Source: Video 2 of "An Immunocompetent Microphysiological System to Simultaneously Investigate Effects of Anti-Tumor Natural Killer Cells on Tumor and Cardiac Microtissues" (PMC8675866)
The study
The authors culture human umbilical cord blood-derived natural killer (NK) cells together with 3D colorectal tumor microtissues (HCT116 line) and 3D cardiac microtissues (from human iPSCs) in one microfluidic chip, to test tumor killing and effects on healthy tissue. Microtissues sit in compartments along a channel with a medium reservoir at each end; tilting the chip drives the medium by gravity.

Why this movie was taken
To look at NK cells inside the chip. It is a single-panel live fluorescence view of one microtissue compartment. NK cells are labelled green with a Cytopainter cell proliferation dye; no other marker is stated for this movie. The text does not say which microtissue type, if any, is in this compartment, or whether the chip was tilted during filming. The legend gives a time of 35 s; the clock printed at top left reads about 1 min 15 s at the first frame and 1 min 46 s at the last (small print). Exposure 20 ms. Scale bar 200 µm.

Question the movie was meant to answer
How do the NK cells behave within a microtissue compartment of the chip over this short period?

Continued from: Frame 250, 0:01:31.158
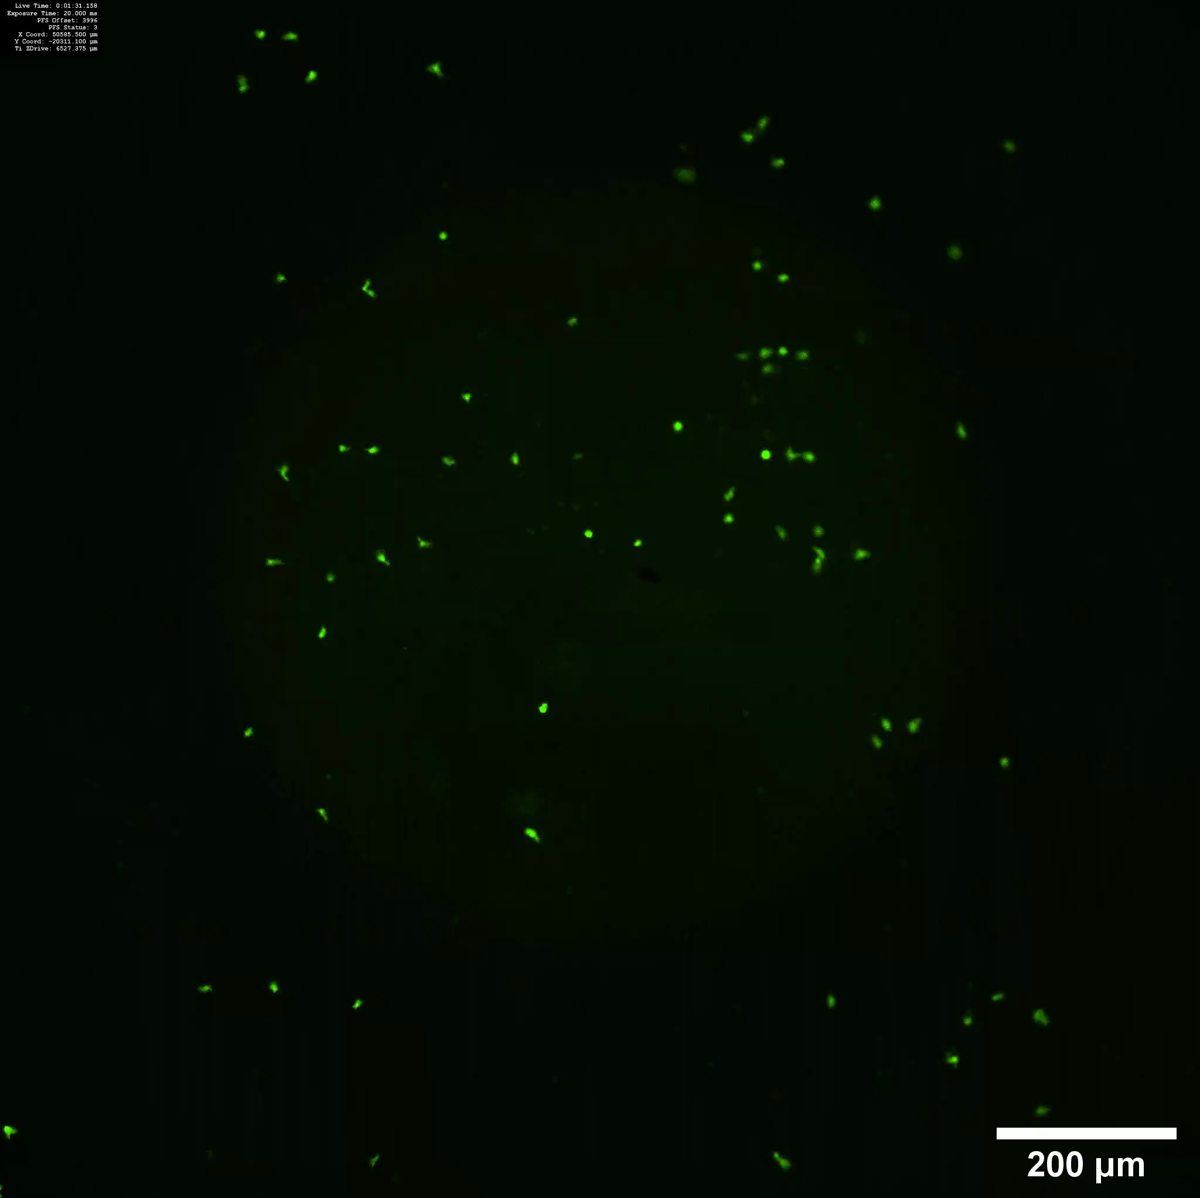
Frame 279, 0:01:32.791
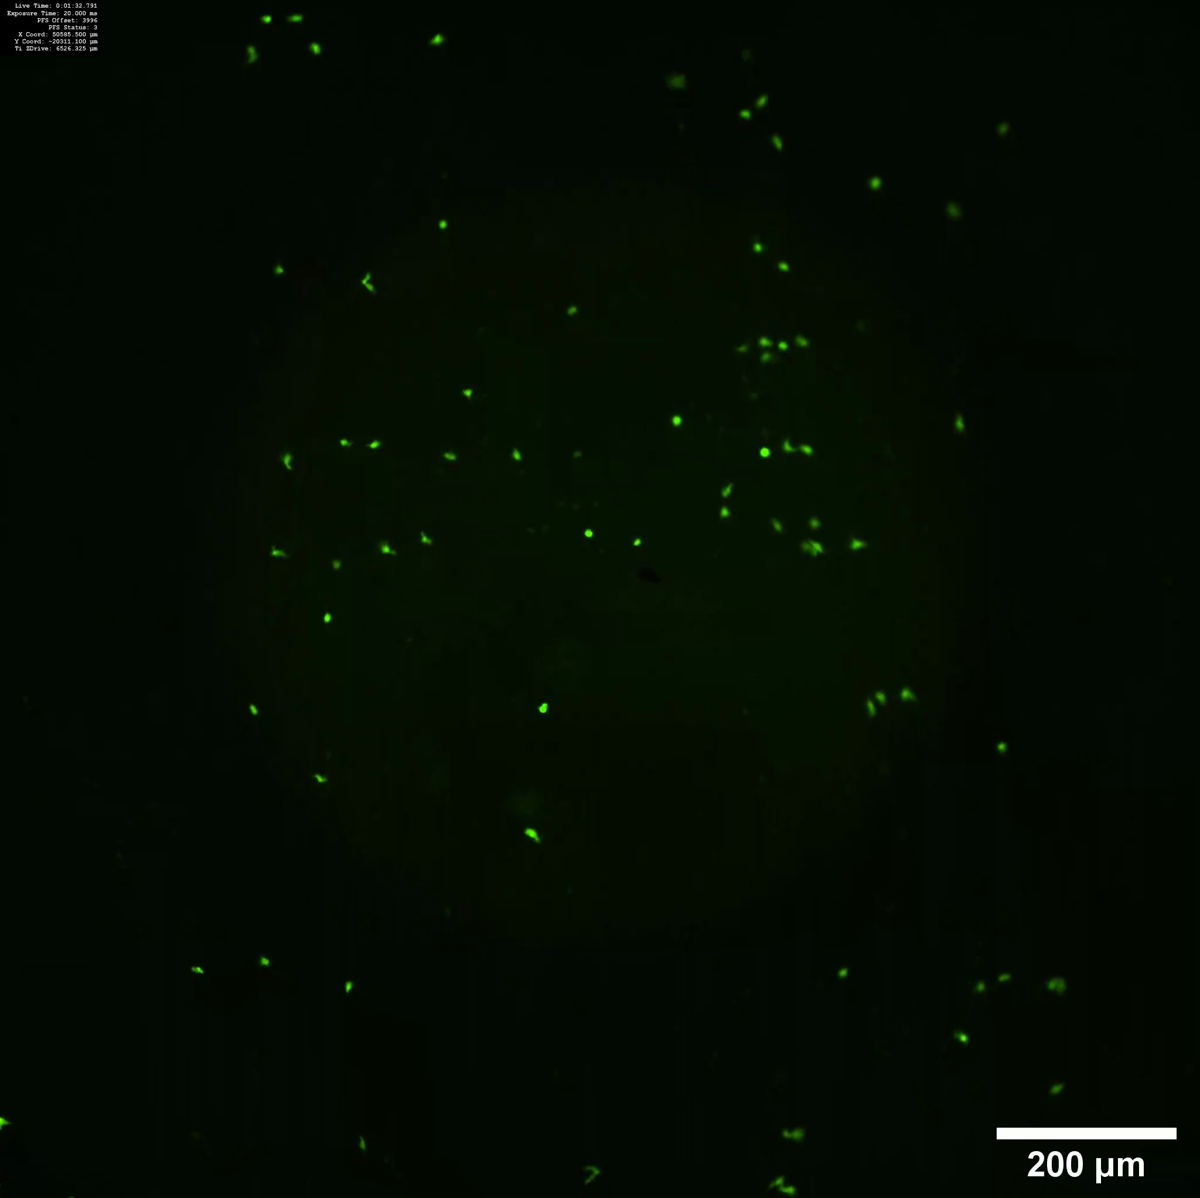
The current holds its strength: the medium carries upstream NK cells about 20–40 µm in 1.8 s, much as before. The strongly blurred cell covers about 104 µm (near 58 µm/s) and the blurred flank cell about 47 µm (near 26 µm/s). Both modestly outpace their drift of a few seconds ago (about 51 and 23 µm/s) while upstream cells on the whole do not, suggesting that the medium speeds up locally toward the exit, perhaps because its path narrows.

Sheltering still holds: the two upstream cells stay put and the two innermost creep by about 1 µm or less. A round flank cell advances only about 3 µm while the two cells beside it move about 7–10 µm, so closeness has not bound it to them.

In a drifting trio on that flank, the rear cell catches up with a neighbour, closing from about 23 to 16 µm, as unequal flow can explain. Nearby, the end-to-end pair shortens into one compact, lobed outline within about a second. Its two members slide into overlap as they drift, so the bodies are not held in a rigid line.

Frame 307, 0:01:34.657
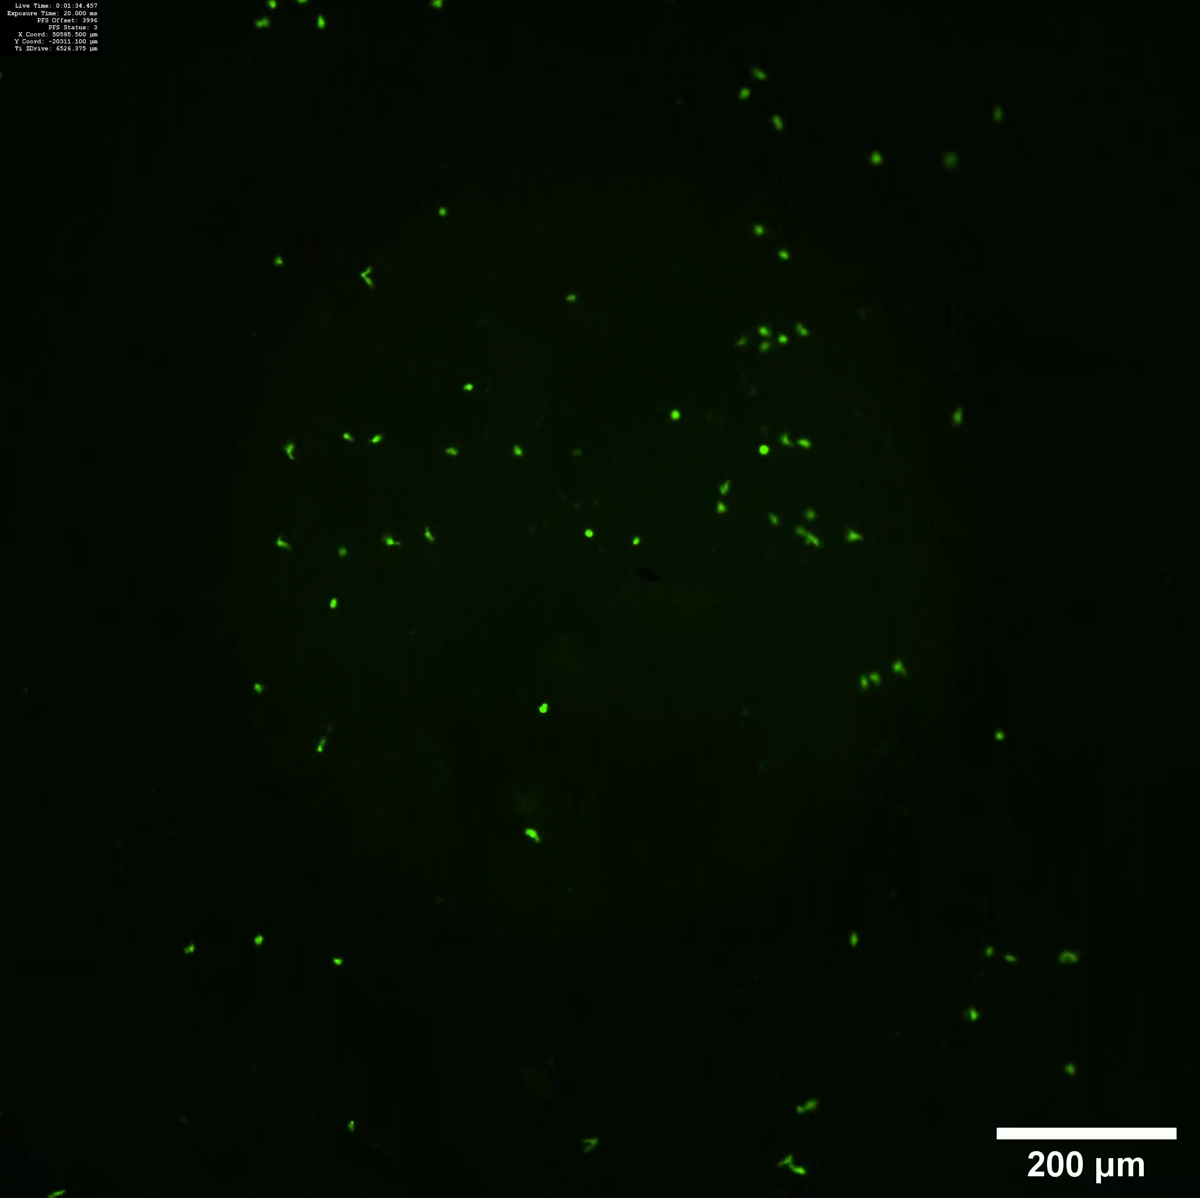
The current still moves the NK cells, and it now carries the first strongly blurred one out of view downstream, ending its passage over the sheltered zone without any sign of capture. Other cells regain speed gradually as they leave the centre: over about 1.7 s, they advance some 4–8 µm inside the slow zone, 13–20 µm at its downstream edge and 23–40 µm farther out. This graded recovery again suggests passive transport through sheared medium.

Upstream, one cell overtakes its neighbour, covering about 41 µm against 23, and in the flank trio the rear cell closes from about 16 to 13 µm. Unequal flow can bring NK cells together as well as separate them, so these approaches are not evidence of attraction.

The two upstream cells remain in place, while the two innermost creep by roughly 0.5–2 µm. No sharply focused cell drifts close past the upstream pair, as if something unlabelled keeps the current off them, so shelter and adhesion stay unresolved. The overlapped flank pair stretches into an elongated two-lobed outline as its members shift apart again.

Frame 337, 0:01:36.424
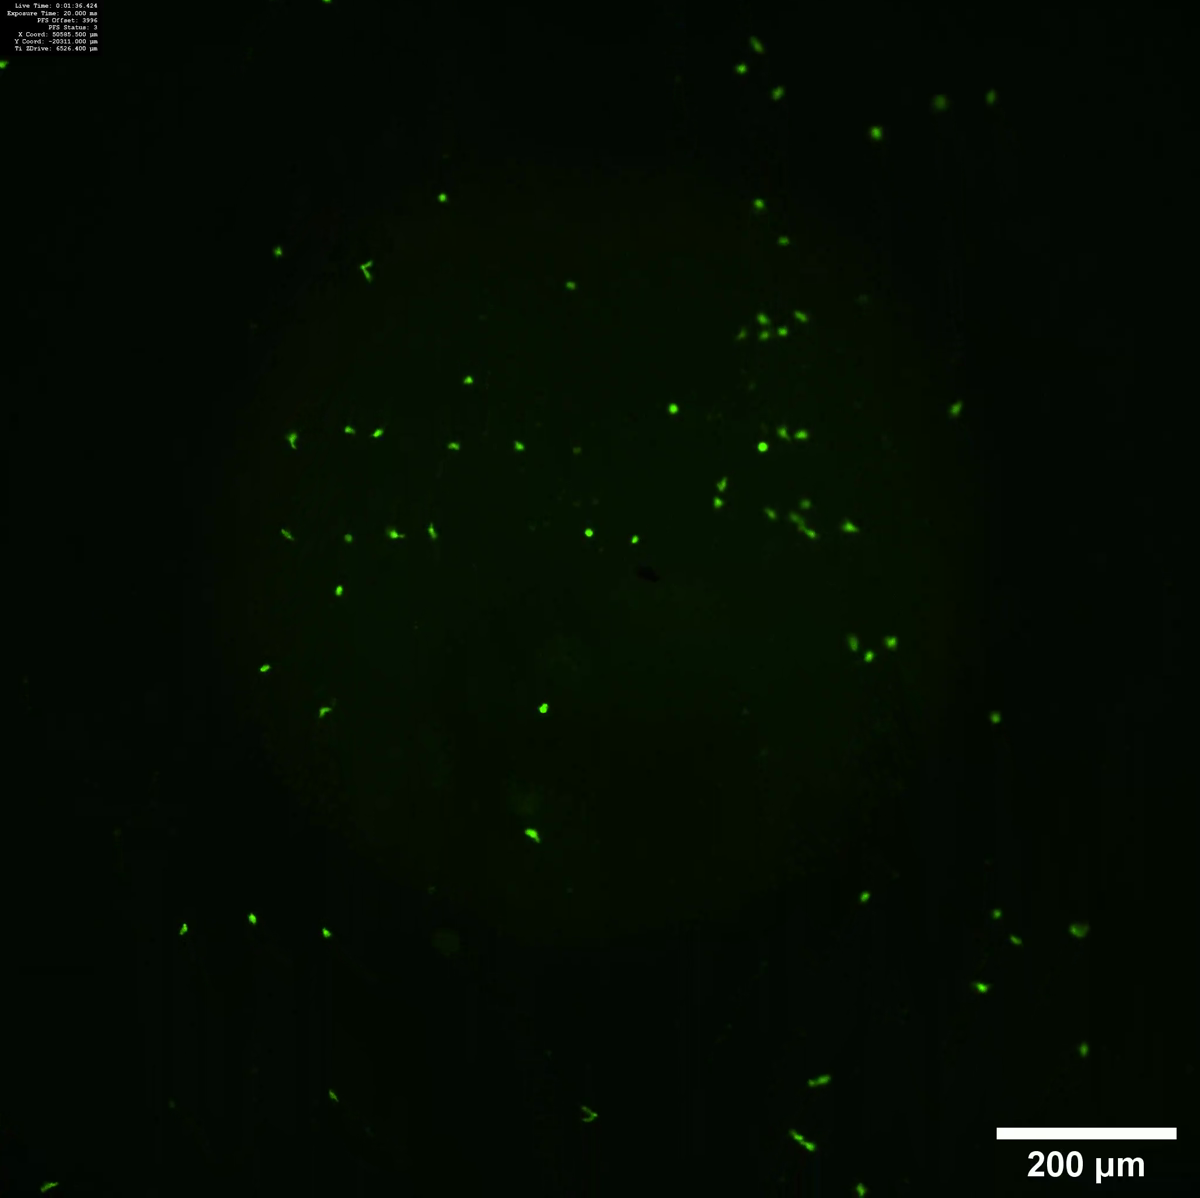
The current now carries one NK cell right past its neighbour, showing that even near contact between these two does not capture either. In the flank trio, the rear cell that had been closing draws level, passes and comes out ahead, travelling about 44 µm in roughly 1.9 s while the other two make 26–30 µm. Its gap to the nearest cell, about 13 µm at the start, reopens to about 22 µm. The passing cell also becomes blurrier than that neighbour, so it probably rides in a faster layer at another height, and the two may never have touched. Upstream, the overtaking cell likewise keeps pulling away, covering about 42 µm against 21.

The drive looks undiminished: the blurred flank cell advances about 65 µm near the exit, while cells in the slow zone make 3–8 µm. The two upstream cells stay put, and the two innermost creep by roughly 1–2 µm. A straight upstream-flank cell bends while drifting about 39 µm; tumbling could explain this, but active bending cannot be excluded.

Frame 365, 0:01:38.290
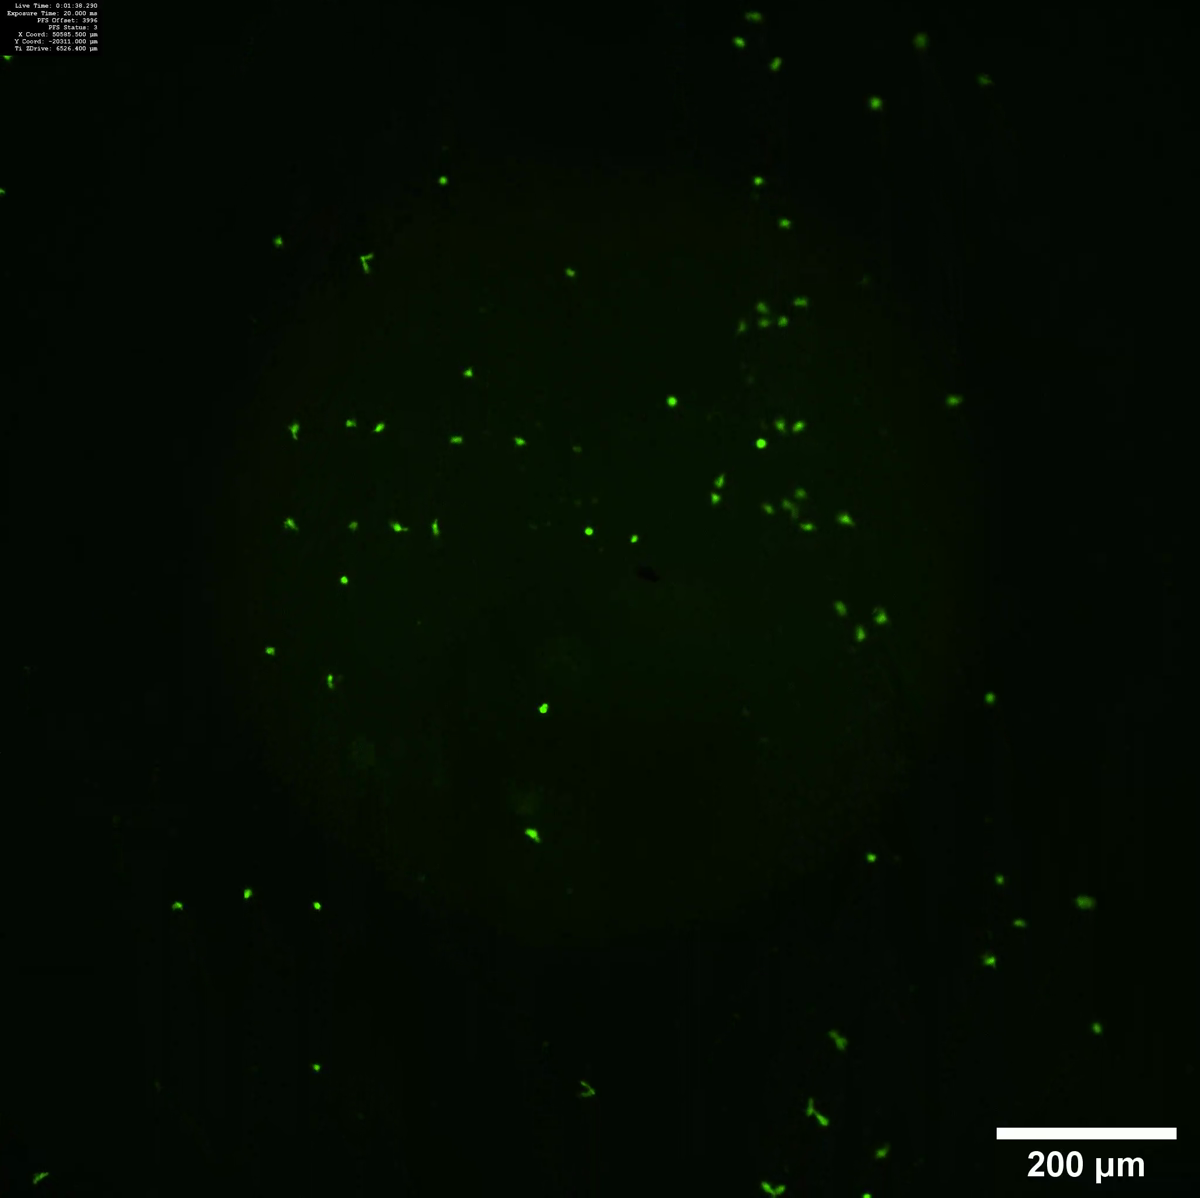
The NK cells keep riding the layered current, and one now gives clean evidence of tumbling. An upstream two-lobed cell, or joined doublet, turns smoothly by about 70° in 1.7 s while drifting about 49 µm, with its length and lobes largely preserved. Shear can rotate such a body without any crawling. Another upstream cell changes from elongated to forked, and a third from elongated to round; rotation remains possible, though reshaping is not excluded.

The cell that passed through the flank trio now leads by about 36 µm, up from 23. The flank pair once lying end to end comes fully apart, its centres moving from about 23 to 34 µm, so it was not firmly bonded.

A very faint, strongly blurred object, probably a cell far out of focus, covers roughly 230 µm at about 130 µm/s, after entering at about 100. It veers outward and then runs along the flank of the area that drifting cells avoid, so even fast medium at another height goes around it and speeds up beside it, as expected of an obstacle. The two upstream cells inside that area stay put, and the two innermost creep by about 1 µm.

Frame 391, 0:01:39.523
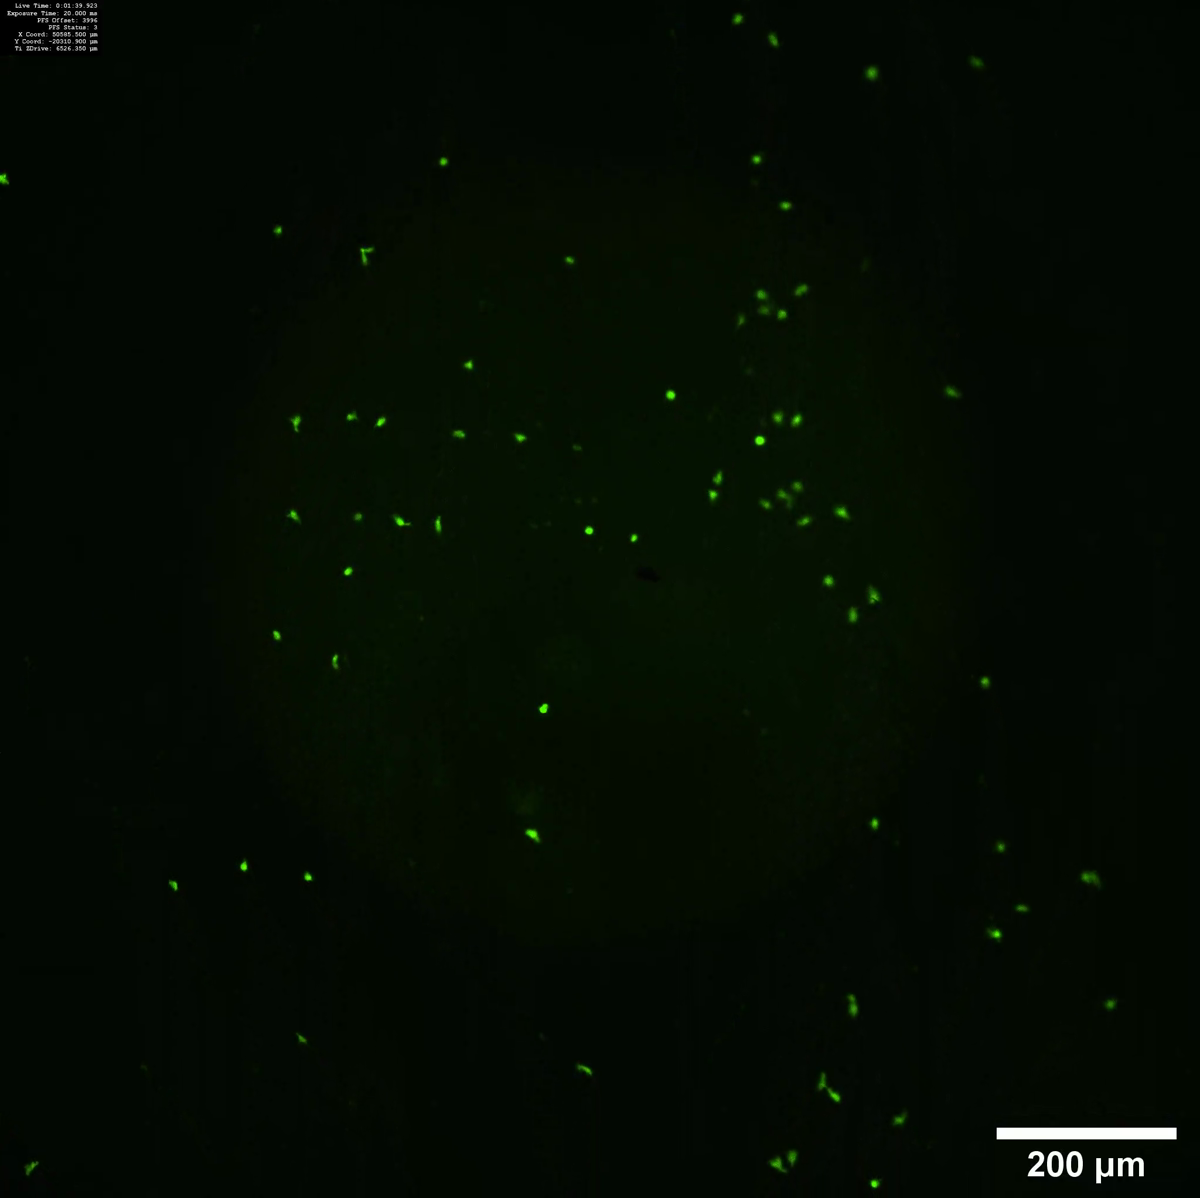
The current keeps carrying the NK cells along unchanged routes, with upstream cells covering mostly 20–40 µm in about 1.6 s while those in the slow zone make 3–8 µm. That is the pace of the previous steps, so the drive is steady.

The two-lobed upstream cell or doublet drifts about 40 µm and turns smoothly by roughly another 30°, its lobes intact, which extends the tumbling reading. A V-shaped cell nearby becomes a bent rod; an edge-on view would explain that, although reshaping remains possible.

In the flank trio the passing cell still outruns the others, with its nearest gap now about 47 µm. By contrast, two cells about 19 µm apart in the slow zone move only about 4 µm with their spacing unchanged. They could be joined, but sharing one slow layer is enough.

The two upstream cells still stay put while the two innermost creep by about 1 µm, and no cell is newly captured beside them.

